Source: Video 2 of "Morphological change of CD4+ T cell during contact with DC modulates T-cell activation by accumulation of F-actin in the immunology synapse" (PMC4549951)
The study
The authors put primary mouse CD4+ T cells (OT-II transgenic, specific for an ovalbumin peptide) together with a mouse dendritic cell line (DC2.4), film the encounters by live confocal microscopy, and study T-cell shape, the contact site and T-cell activation.

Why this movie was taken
It is one of two example movies of single T cells filmed with dendritic cells that were matured with IFN-γ and LPS and loaded with OVA(323–339) peptide. No inhibitor is mentioned for this movie. Left panel: grey transmitted-light view (taken to be the paper's bright-field channel). Right panel: fluorescence of the same field. Red is the T-cell receptor (TCR), labelled on the T cell with a non-blocking Alexa Fluor 647 Fab; green is ICAM-1-EGFP, an adhesion molecule expressed by the dendritic cell. The printed clock runs from 00:00:00 to 00:31:20, read as h:min:s; frames appear to be about 40 s apart, and some are repeated in the file. Scale bar 2 µm.

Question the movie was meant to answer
Do the T cell's outline, its bright-field appearance and the distribution of TCR and ICAM-1 change over time with a dendritic cell, and if so, how, when and where?

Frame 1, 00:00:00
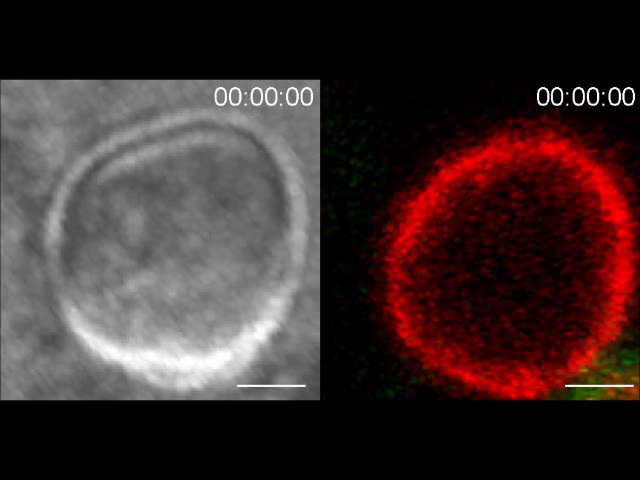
A CD4+ T cell lies against a dendritic cell that presents the peptide its receptor recognises, and it has no organised synapse. The TCR is spread around its whole surface as a nearly continuous ring, somewhat stronger along one flank and the free side but not gathered where the dendritic cell lies. The T cell is a smooth, uneven oval, about 7.2 by 6.6 µm, with a flattened flank on the side away from the dendritic cell. In transmitted light a second contour runs just inside part of its edge. It coincides roughly with the TCR-labelled surface, so the outer line is probably an optical halo around the cell and the pair need not mark the nucleus. ICAM-1 marks the dendritic cell at one lower edge of the T cell, where some TCR-channel signal overlaps it; only faint signal appears elsewhere, so little of the partner lies in this optical plane.

In other work, TCR binding to peptide–MHC triggers calcium and actin signalling, and activates the integrin LFA-1, which grips ICAM-1. Receptors then form microclusters and move toward the contact, while the cell flattens and polarises. The non-blocking Fab lets TCR be followed without preventing recognition. The film can test whether TCR and ICAM-1 redistribute together and whether T-cell shape changes with them. One frame cannot show whether signalling has begun.

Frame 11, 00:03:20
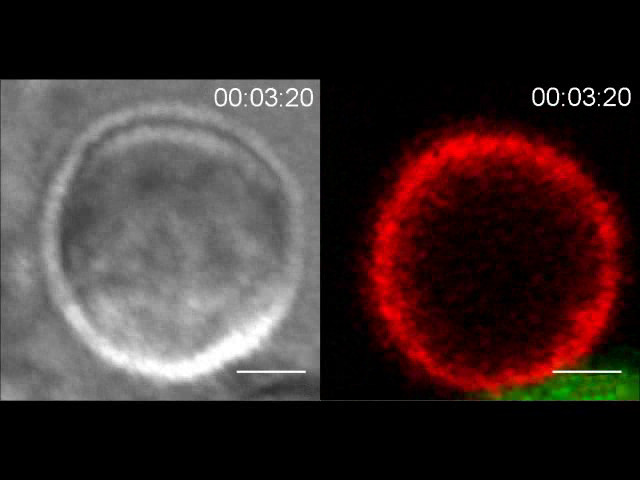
The T cell rounds up without yet building a synapse. Its flattened flank bows outward over about three minutes until the outline is nearly circular. The width stays near 7 µm, so this is reshaping rather than spreading or swelling. Cortical actomyosin tension could drive it. In other work, recognition of cognate peptide–MHC by thymocytes brings a rapid calcium flux and migratory arrest (PMC3660248), and rounding often goes with arrest, but calcium was not imaged here.

The TCR still encircles the cell, but its uneven weighting does not fade; it moves. The flank that was strongest at the start becomes one of the weaker ones, while the free side opposite the dendritic cell strengthens. The TCR pattern and the outline both match their starting forms best if turned by roughly 30–45° in the same direction, mostly between 00:02:00 and 00:02:40. The T cell has therefore probably rolled against its partner, which would also explain part of its change in outline; a shift in focus remains possible. TCR beside the dendritic cell is at most about a tenth above the cell's average, so there is no clear gathering.

The dendritic cell's ICAM-1 now shows as a brighter strip beneath the T cell, and the overlapping TCR-channel signal is largely gone. More of the dendritic cell has probably entered the plane; ICAM-1 recruitment by LFA-1 is not established.

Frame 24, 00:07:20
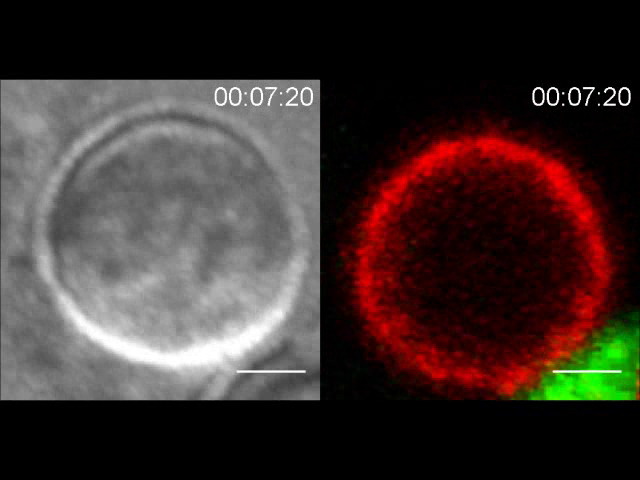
The dendritic cell shifts up alongside the T cell, which still shows no sign of polarising. The ICAM-1 strip barely changes to 00:04:40, although the fluorescence view at that time repeats the one at 00:04:00. From about 00:05:20 it climbs along the T cell's lower flank and brightens, and by the end a dendritic-cell edge is also visible there in transmitted light. ICAM-1 withdraws from beneath the T cell by about as much as it climbs, so the dendritic cell changes position along the T cell rather than widening their contact. Its ICAM-1 peaks slightly back from the interface. That fits a dendritic cell moving or ruffling into the optical plane better than LFA-1 pulling ICAM-1 to the contact.

The TCR still forms a ring and is no stronger at the contact than elsewhere. Brief overlap with ICAM-1 near 00:06:00 does not last, so it is probably blur between two touching membranes. The T cell stays round. Early signalling could already be under way, since neither label reports calcium or small, short-lived receptor clusters, but large-scale synapse assembly has not begun in this plane.

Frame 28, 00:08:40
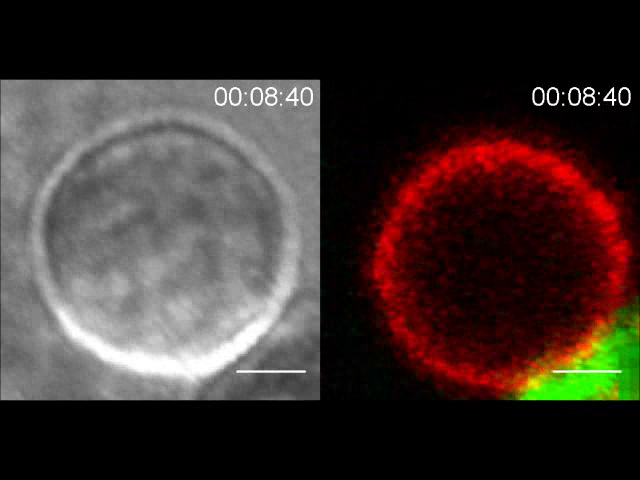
The T cell and dendritic cell now press into a broader, tighter contact. By 00:08:00 the T cell's flank has begun to straighten along the interface, and by 00:08:40 both the TCR outline and the transmitted-light edge show a flat face ending in a blunt corner, while the rest of the cell stays round. LFA-1 adhesion and local actin remodelling probably help flatten it, though pushing by the dendritic cell could do the same.

ICAM-1 now reaches high intensity right up to the interface, no longer peaking behind it, and overlaps the TCR along about 3 µm of the contact by 00:08:40. This makes ICAM-1 recruitment more plausible, but more dendritic-cell membrane in the plane, or blur between touching membranes, remains possible. The TCR still rings the cell. Along the contact it averages about a sixth more than on the free surface, a difference that spill of the bright ICAM-1 signal into the TCR channel could produce, so contact flattening precedes any large-scale TCR gathering here. The T cell's interior looks more mottled, perhaps from a small focus change.

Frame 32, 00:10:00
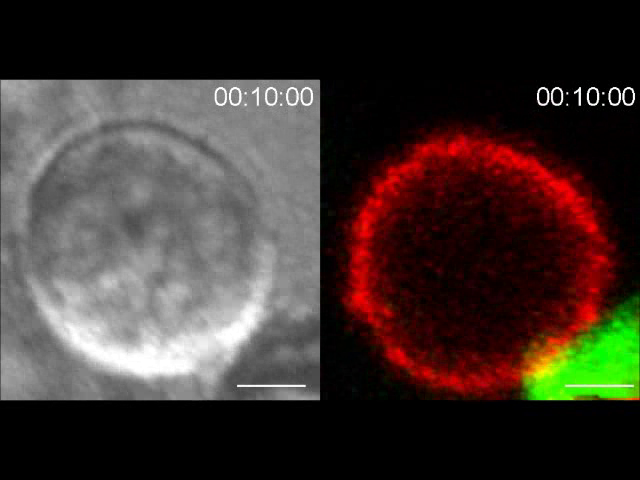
The T cell keeps its contact with the dendritic cell, but the zone where TCR and ICAM-1 overlap shortens from about 3 to 2 µm while its surface away from the interface begins to lose its smooth roundness. By 00:09:20 the TCR ring thickens and bulges slightly on the flank roughly opposite the dendritic cell. By 00:10:00 a blunt corner with a shallow notch beside it marks this flank, a little further round. Local loosening of the actomyosin cortex, or a small membrane fold, probably explains it; a change in focus could contribute, because the transmitted-light rim there also becomes fainter.

At one end of the contact, the blunt corner sharpens into a small point. ICAM-1 covers this spot, so it may be dendritic-cell membrane rather than a T-cell protrusion. Overlap of TCR with ICAM-1 is now concentrated there, and TCR along this shorter zone is about a quarter brighter than on the free surface. That may be a modest local gathering of receptors, but spill from ICAM-1 or stacked membranes could account for much of it. ICAM-1 stays high up to the interface. The TCR still encircles the rest of the cell, so early reshaping continues without clear synapse assembly.

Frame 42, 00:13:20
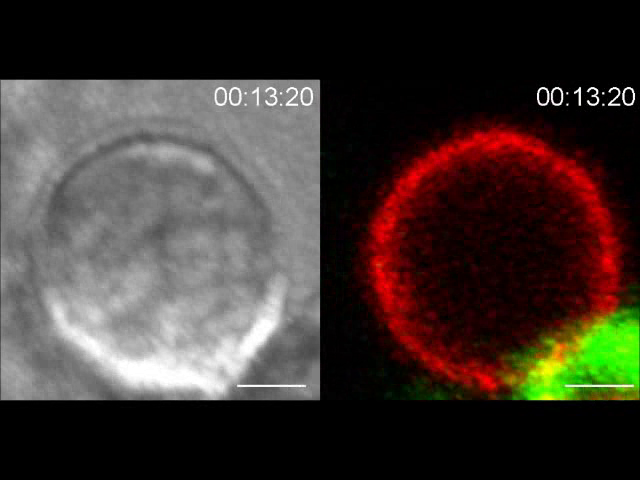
The T cell re-expands its contact with the dendritic cell, while its free surface becomes smooth again. The notch opposite the contact disappears. A step on the free side and a blunt corner on the flank beside the contact stand out at 00:10:40–00:11:20, which is one repeated image, and both are nearly gone by 00:12:40. The loss of roundness was therefore temporary, probably brief cortical loosening or membrane folding rather than lasting polarisation.

Most of the contact change comes after 00:12:00. Until then TCR and ICAM-1 overlap along less than 2 µm; by 00:13:20 they overlap along about 3.6 µm, slightly more than at 00:08:40, and the flat face ends in a distinct corner in transmitted light. Adhesion through LFA-1, helped by actin remodelling, could draw the membranes together, though pushing by the dendritic cell or a focus change could contribute.

TCR along the short contact stays about a quarter brighter than on the free surface until 00:12:00, then falls to the free-surface level as the contact lengthens, so that modest gathering does not last. ICAM-1 is more uneven and dimmer near the interface, which does not support steady recruitment. The TCR still surrounds the free surface, so the broader contact lacks a clear central TCR cluster.

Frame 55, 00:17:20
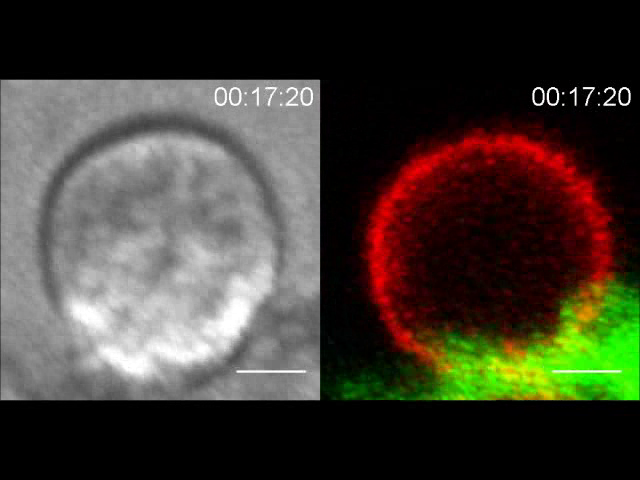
The dendritic cell now cups the T cell's underside, so their contact grows from a short flat face into a broad, curved interface. The fluorescence shown at 00:14:00 repeats that at 00:13:20, and by 00:14:40 the contact has grown only slightly. By 00:15:20 ICAM-1 extends beneath the T cell, and the contact spans roughly 5–6 µm instead of about 4. Its outline then becomes stepped, with ICAM-1 reaching up one flank by 00:17:20. Actin-driven spreading of dendritic-cell membrane, held by LFA-1 on the T cell, could produce this. However, the sudden expansion coincides with a clear focus change in transmitted light, when the T cell's rim darkens and its sharp corner disappears, and the TCR ring narrows slightly, from about 6.9 to 6.7 µm. A different slice through an existing contact may explain much of it.

TCR no longer forms a clean line along the interface; it mixes with ICAM-1 in shifting patches. From 00:16:40 a compact TCR patch sits near the middle of the contact, and by 00:17:20 diffuse TCR-channel signal lies on its dendritic-cell side. This could be receptor clustering, membrane folding or overlap between cells. The patch is no brighter than the strongest TCR on the free surface, and TCR along the whole contact averages slightly less than there. The free surface stays round and keeps its TCR, so a segregated synapse with a central TCR cluster is still not evident.

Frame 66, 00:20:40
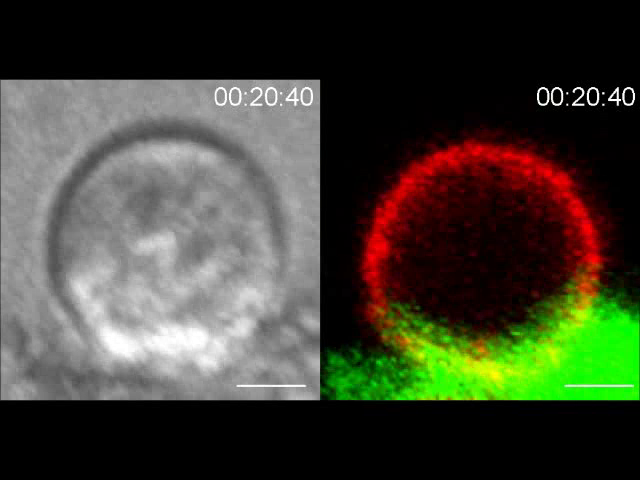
The T cell now sits in a smoother, deeper dendritic-cell cup. The stepped interface persists through 00:18:40, then becomes an even curve by 00:19:20. By 00:20:40 ICAM-1 has climbed both flanks, and the cup spans about 6 µm, compared with roughly 5.5 µm before. Actin-driven dendritic-cell spreading, held by LFA-1, probably contributes, although the T cell could also be sinking into it.

On the newly covered flank, ICAM-1 lies inside the TCR-marked edge rather than outside it. Dendritic-cell membrane therefore probably slopes above or below the T cell, so part of the TCR–ICAM-1 overlap reflects a tilted contact; transfer of ICAM-1 to the T cell is possible but not shown. Brighter ICAM-1 from 00:20:00 could mean recruitment or simply more membrane in the plane.

A small TCR patch recurs near the middle of the contact, perhaps a cluster or fold. It is no stronger than the TCR on the still-round free surface, so broad engulfment has not brought clear central TCR accumulation.

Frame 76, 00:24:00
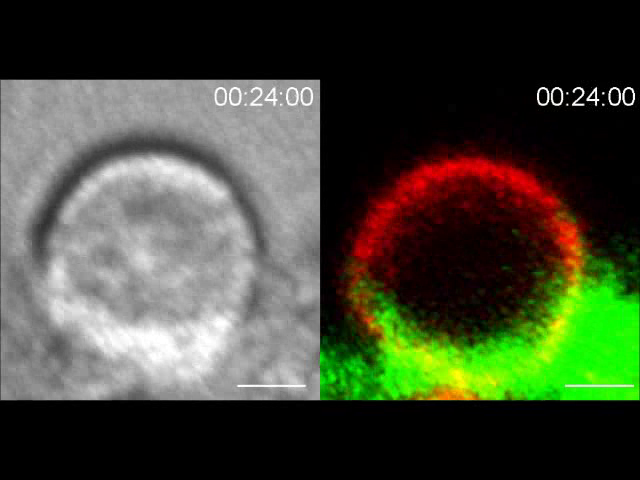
The dendritic cell climbs both sides of the T cell, and a compact TCR-rich patch brightens on the dendritic-cell side of their interface. From 00:21:20 a thin ICAM-1 finger rises along one flank, passing the T cell's mid-height by 00:22:00, while on the other flank ICAM-1 reaches about mid-height by 00:22:40. LFA-1 adhesion and actin-driven wrapping could deepen the cup. Meanwhile the TCR ring narrows from about 6.4 to 6.2 µm before partly recovering by 00:24:00, and the transmitted-light rim alters. The optical plane has therefore probably moved off the T cell's widest level, and some of the deeper cup may be a different slice.

The TCR signal deep in the contact strengthens abruptly at 00:23:20, where only weaker, diffuse signal lay before, and by 00:24:00 it forms a patch beyond the curved lower edge as bright as the strongest free-surface TCR. In transmitted light, the T cell's underside also tapers that way from 00:22:40, so a T-cell protrusion pressing into the dendritic cell is plausible; invasive T-cell pseudopodia have been described early in synapse formation (PMC5404712). A TCR cluster, membrane fold or material transferred to the dendritic cell could look similar. TCR along the contact as a whole averages less than on the free surface, so wholesale receptor movement to the contact is still not shown.

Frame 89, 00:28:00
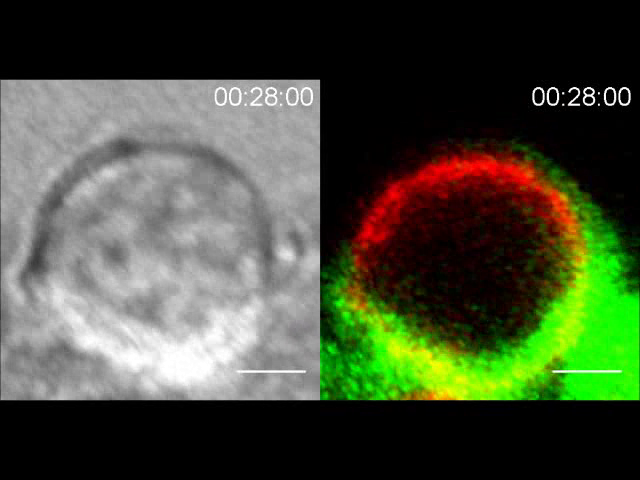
The dendritic cell extends a thin sheet of membrane up one side of the T cell, turning the cup into a partial wrap. Until 00:25:20 ICAM-1 on this flank is only a narrow finger lying on the TCR-marked edge and ending above mid-height. From 00:26:00 it also forms a layer outside that edge, which thickens and advances roughly 2 µm, nearing the free pole by 00:28:00. A small nub appears on the free pole in transmitted light from 00:27:20, perhaps the tip of this sheet. Actin-driven protrusion, held by LFA-1, probably produces the wrap; in other work, dendritic cells lacking the actin regulator WASp make smaller contacts with T cells (PMC5404712). A focus change contributes at most partly, since the advance is progressive but the transmitted-light rim also fades.

ICAM-1 also lies outside the T cell's opposite flank, where it earlier appeared inside the edge. This supports a tilted dendritic-cell membrane there over ICAM-1 transfer. Its upper limit on that side does not advance.

The TCR stays strongest around the free pole, and overlaps ICAM-1 as a more continuous band along the lower contact. The TCR-rich patch beyond the contact fluctuates and is partly cut off by the field edge, so it does not show a growing central cluster. Engulfment again outpaces visible TCR reorganisation.

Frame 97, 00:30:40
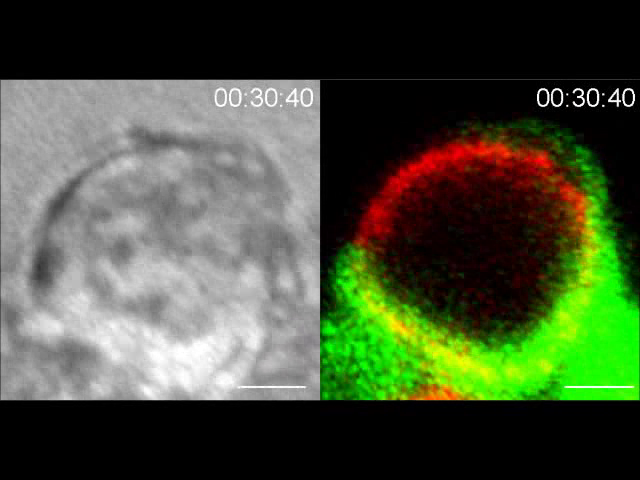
The dendritic cell keeps wrapping the T cell, and its leading sheet now shows in transmitted light as well as by ICAM-1. On the flank covered earlier, a second contour appears outside the T cell by 00:29:20. By 00:30:40 this is a broad rim with small vesicle-like bodies. The ICAM-1 layer is strong up to the shoulder beside the free pole, and its faint leading edge reaches the pole by 00:28:40 and lies just past it by 00:30:00, close to the nub seen there in transmitted light. The layer stands about 0.8–1 µm off the TCR-marked edge at 00:30:00. By 00:30:40 it has drawn in to about 0.3 µm on the flank but not at the shoulder, as LFA-1 adhesion or a small focus change could produce. All this strengthens the case for a real dendritic-cell protrusion, probably actin-driven, though the T cell's own rim there also blurs.

On the opposite flank, ICAM-1 consolidates into a blunt lip that ends sharply where the uncovered, strongly TCR-labelled surface begins, without climbing further. The T cell's lower flank stays straight beneath it, as firm adhesion or dendritic-cell pressure could produce.

TCR persists as a band overlapping ICAM-1 along the contact, without a central cluster; dimmer stretches near the shoulder fluctuate. The patch beyond the contact remains cut off by the field edge. Wrapping is still incomplete.

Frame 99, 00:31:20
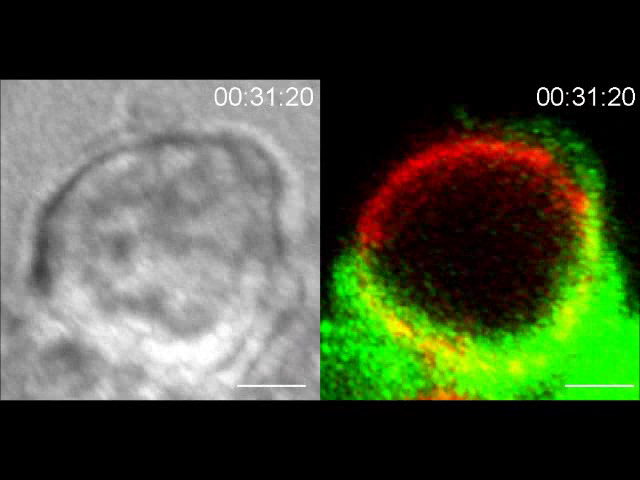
The dendritic cell keeps its partial wrap to the end, while the thin edge of its sheet still shifts near the T cell's free pole. A faint ICAM-1 wisp now stands just off that pole, matching a pale bulge in transmitted light where the small nub was, so the sheet has probably thrown up a small actin-driven ruffle. On the flank below, the ICAM-1 layer stays close to the TCR-marked edge and narrows only slightly, overlapping it in a strip; at the shoulder it still stands about 0.7 µm off. LFA-1 adhesion could hold the closer stretch, but one 40 s step with a focus change cannot show this. The T cell's rim sharpens and the vesicle-like bodies vanish, so those were perhaps folds or out-of-focus membrane.

TCR remains strong on the uncovered surface and overlaps ICAM-1 along the cup, without a central cluster. Over 31 minutes, this plane therefore shows a small flat contact becoming a deep cup, with the T cell still rounded and no clear bull's-eye synapse; signalling itself was not measured.

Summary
A T cell recognises peptide–MHC on a dendritic cell through its TCR, while its integrin LFA-1 grips ICAM-1. In other work, both receptors then reorganise into a synapse. Here the T cell starts as a 7.2 by 6.6 µm oval with TCR around its whole surface and little dendritic cell in the plane. It rounds up, and probably rolls, by 00:03:20. A flat contact of about 3 µm forms by 00:08:40, shortens to under 2 µm while the free surface briefly notches near 00:10:00, and re-expands to 3.6 µm by 00:13:20. From about 00:15:20 the interface becomes broad and stepped, then a smooth cup by 00:20:40. The cup climbs both flanks by 00:24:00, and from 00:26:00 a sheet of dendritic-cell membrane advances outside the T cell, its faint edge reaching the free pole by 00:28:40. By 00:31:20 the T cell is partly wrapped. Actin-driven dendritic-cell protrusion held by LFA-1 probably drives this, although neither actin nor LFA-1 was imaged.

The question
Partly. The T cell's outline changes modestly: uneven oval (00:00:00), nearly circular with one flat face (00:08:40), then a dome set in a cup (00:24:00, 00:31:20). It never elongates. ICAM-1 changes most, spreading from one lower edge up both flanks. Dendritic-cell spreading probably explains this more than molecular recruitment. TCR along the contact is about a fifth brighter than on the free surface from 00:08:40 to 00:12:40, which ICAM-1 spill could largely explain, then equal or dimmer to the end, apart from local patches. In the companion movie of the same kind of contact, TCR visibly gathers at the interface as the T cell changes shape. In transmitted light, the paired edge lines give way to a dark free rim by 00:15:20, and the TCR ring narrows from 6.9 to about 6.2 µm by 00:23:20. Both point to a changing focal plane, which limits how much of the cup's growth is certain. A single plane, no activation readout and no peptide-free control prevent linking these changes to antigen recognition.

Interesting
1. The dendritic cell appears to wrap the T cell (00:24:00–00:31:20). This could enlarge the signalling surface or begin engulfment. I am fairly confident of the wrapping, not of its purpose. Three-dimensional imaging with labelled dendritic-cell actin, with and without peptide or LFA-1 blockade, would test it.

2. A TCR-rich patch lies beyond the contact from 00:23:20, with a remnant at the field edge at 00:31:20. It could be a T-cell protrusion, shed vesicles or membrane taken by the dendritic cell. In cytotoxic T cells, activated TCR is shed in vesicles that the target cell takes up (PMC7614748). My confidence in any one is low. A T-cell membrane dye, z-stacks and analysis of separated dendritic cells would distinguish them.

3. TCR averages roughly a fifth less along the covered surface than on the free surface from 00:20:40, in the TCR channel alone. Receptors might be internalised, shed or displaced, but membrane tilt could spread the signal. My confidence in the cause is low. Quantification in three dimensions and a surface-versus-internal TCR assay, compared with peptide-free contacts, would test this.

